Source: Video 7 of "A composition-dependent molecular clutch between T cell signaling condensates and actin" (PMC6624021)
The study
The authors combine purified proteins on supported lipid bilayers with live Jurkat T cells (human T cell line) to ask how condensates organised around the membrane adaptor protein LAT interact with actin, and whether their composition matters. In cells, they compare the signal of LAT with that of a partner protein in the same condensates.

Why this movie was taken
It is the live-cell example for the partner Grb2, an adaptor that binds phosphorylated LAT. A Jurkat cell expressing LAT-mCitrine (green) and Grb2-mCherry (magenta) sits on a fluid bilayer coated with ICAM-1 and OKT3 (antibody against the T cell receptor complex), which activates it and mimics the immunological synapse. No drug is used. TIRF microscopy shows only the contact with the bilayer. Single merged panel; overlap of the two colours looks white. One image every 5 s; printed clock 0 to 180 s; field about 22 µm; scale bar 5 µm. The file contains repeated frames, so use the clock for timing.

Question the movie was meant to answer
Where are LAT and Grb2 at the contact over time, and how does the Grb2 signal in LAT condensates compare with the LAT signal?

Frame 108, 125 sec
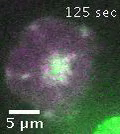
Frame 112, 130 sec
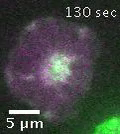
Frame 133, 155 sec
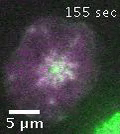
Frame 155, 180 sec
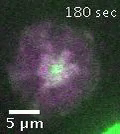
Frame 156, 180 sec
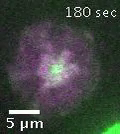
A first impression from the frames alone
Central patch resolves into a small LAT-rich core inside a Grb2-bearing shell, with core and border changing separately. Seen: around 130-145 s the LAT-rich core narrows from a broad patch to a small spot. The surrounding border keeps both proteins and becomes broader and more ragged, and this core-shell layout lasts to 180 s. The background predicts co-transport of Grb2 with LAT but not a sharp internal boundary at the end point. Inference: the centre may hold two LAT pools, for example LAT vesicles or dephosphorylated LAT in the core and Grb2-bound phospho-LAT at the border. The narrowing could be internalisation, vesicles leaving the TIRF layer, or simply unclipping of a saturated LAT display as neighbour light leaves at about 125-130 s. The further narrowing after 130 s, when the surroundings are already dark, argues against borrowed light alone.

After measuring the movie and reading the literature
LAT concentrates inside a broader central Grb2 patch
In the one cell available, the LAT signal at the centre of the contact shrinks towards a small peak while its partner Grb2 stays spread over a broader patch, but both colours remain throughout and the cause cannot be told from this movie.

This rests on one cell; the paper has no second wild-type Grb2 movie, and the tests that would give a cause (phospho-LAT, a vesicle marker, blocked endocytosis, raw channels) cannot be run here.

LAT condensates bring Grb2 to the synapse centre. The first reader saw the central patch become a LAT-rich core in a Grb2-bearing shell at about 130-145 s.

The late change is real in the pixels. LAT becomes a small peak on a ragged base while Grb2 stays broad. The area above 75% of central LAT falls from about 8.6 to 4.5 um2 while the Grb2 half-level area grows from about 23 to 28 um2. Neighbour light and clipping explain about a third of the 125-130 s step, not the later state; gamma, centre and background choices do not remove it.

Three parts need changing. Grb2 fills the centre as a plateau, so there is no shell of Grb2. The boundary is a gradient. The difference begins earlier: the ratio contrast is present by 50 s, and with another background subtraction partly at 0 s.

Two phases can be measured. From 0 to 50 s Grb2 falls about 20% in the core but not at the border or in the surrounding cell, so uniform bleaching is not the reason. From 130 to 180 s LAT falls 17% at the border and 7% in the core, while Grb2 at the border holds. Against a local loss, LAT in the rest of the cell also drops about 10%, noisily, and border LAT relative to the cell shows no significant change. The core ratio does not keep rising.

The favoured account is age sorting: newer two-colour condensates join the border while older central LAT has less Grb2. The paper's pooled plot agrees, with a significant Grb2:LAT fall to about 0.7 at the innermost position, although the text says Grb2 is maintained and the time-aligned ratio is flat. I withdraw the claim that border and peripheral ratios match. General LAT dimming sparing the core, or vesicular LAT below the centre, remain possible.

In other movies, 1 of 3 Nck cells has a LAT-dominated centre with partner-bearing puncta around it, and 0 of 4 two-colour movies shows the late narrowing.

Lower Grb2 association with the cSMAC than LAT is known. What is left as new is the late LAT narrowing in one cell; raw radial profiles from the paper's 11 Grb2 cells would settle whether it is general.

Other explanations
1. General LAT-mCitrine dimming (bleaching or less surface LAT) with the core replenished or slower to dim. For: cell LAT about -10%, border/cell change not significant. Against: uniform bleaching alone cannot change a profile's shape, so the core must differ; published bleaching control found similar rates in both channels, outside the cSMAC. About 20%.
2. Vesicular/endosomal LAT beneath the centre adds Grb2-free LAT. For: LAT vesicles reach the synapse after first clusters. Against: core LAT does not rise; no marker imaged. About 15%.
3. LAT internalisation from the border. For: c-Cbl-driven loss of LAT complexes is known. Against: Grb2 at the border does not fall; border-specific loss not significant. About 8%.
4. Display: clipping and neighbour glow. For: part of the 125-130 s step. Against: pedestal, gamma and annulus tests; unclipped broad 0 s frame. About 10% as main cause.
5. Membrane lifting out of TIRF: should dim both colours; Grb2 patch widens instead. About 2%.

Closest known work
NEAREST: PMC6624021, the source (passages and figures opened): Grb2:LAT lower next to the centre. Same direction; it is per tracked condensate, without the patch's own profile or time course. LEFT AS NEW: only the late narrowing of LAT inside a broader Grb2 patch, in one cell.
PMC6821493 (passages opened): LAT is an integral cSMAC component and Grb2 association with it is less prevalent; on APCs, no core-border layout.
PMC6336795 (passages opened): LAT partners leave microclusters at different rates, Grb2 and PLCg1 slowly; coverslip microclusters, not the cSMAC.
PMC5964120 (passages opened): plasma-membrane LAT/Grb2 clusters first, VAMP7 vesicles at 45-60 s; no central two-colour layout.
PMC7916135 (passages opened): LAT vesicle carriers at the synapse; no Grb2.
PMC7034843 (abstract opening only, not opened): internalised LAT goes to lysosomes on activation.
None found showing LAT narrowing inside a stable Grb2 patch; the search covered open papers by title and abstract only.

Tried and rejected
Unclipping/neighbour light as main cause: rejected, kept as about a third of the 125-130 s step. Hollow Grb2 shell: rejected. Onset at 130 s: rejected. Uniform bleaching for the early core Grb2 fall: rejected, border and cell do not fall. Equality of border and peripheral ratios (my earlier argument): withdrawn, methods differed and the matched check did not give equality. Border-specific late LAT loss: tested against the cell, not significant. Lift-off alone: rejected. Repeat of late narrowing in Nck and Grb2Basic movies: 0 of 4.

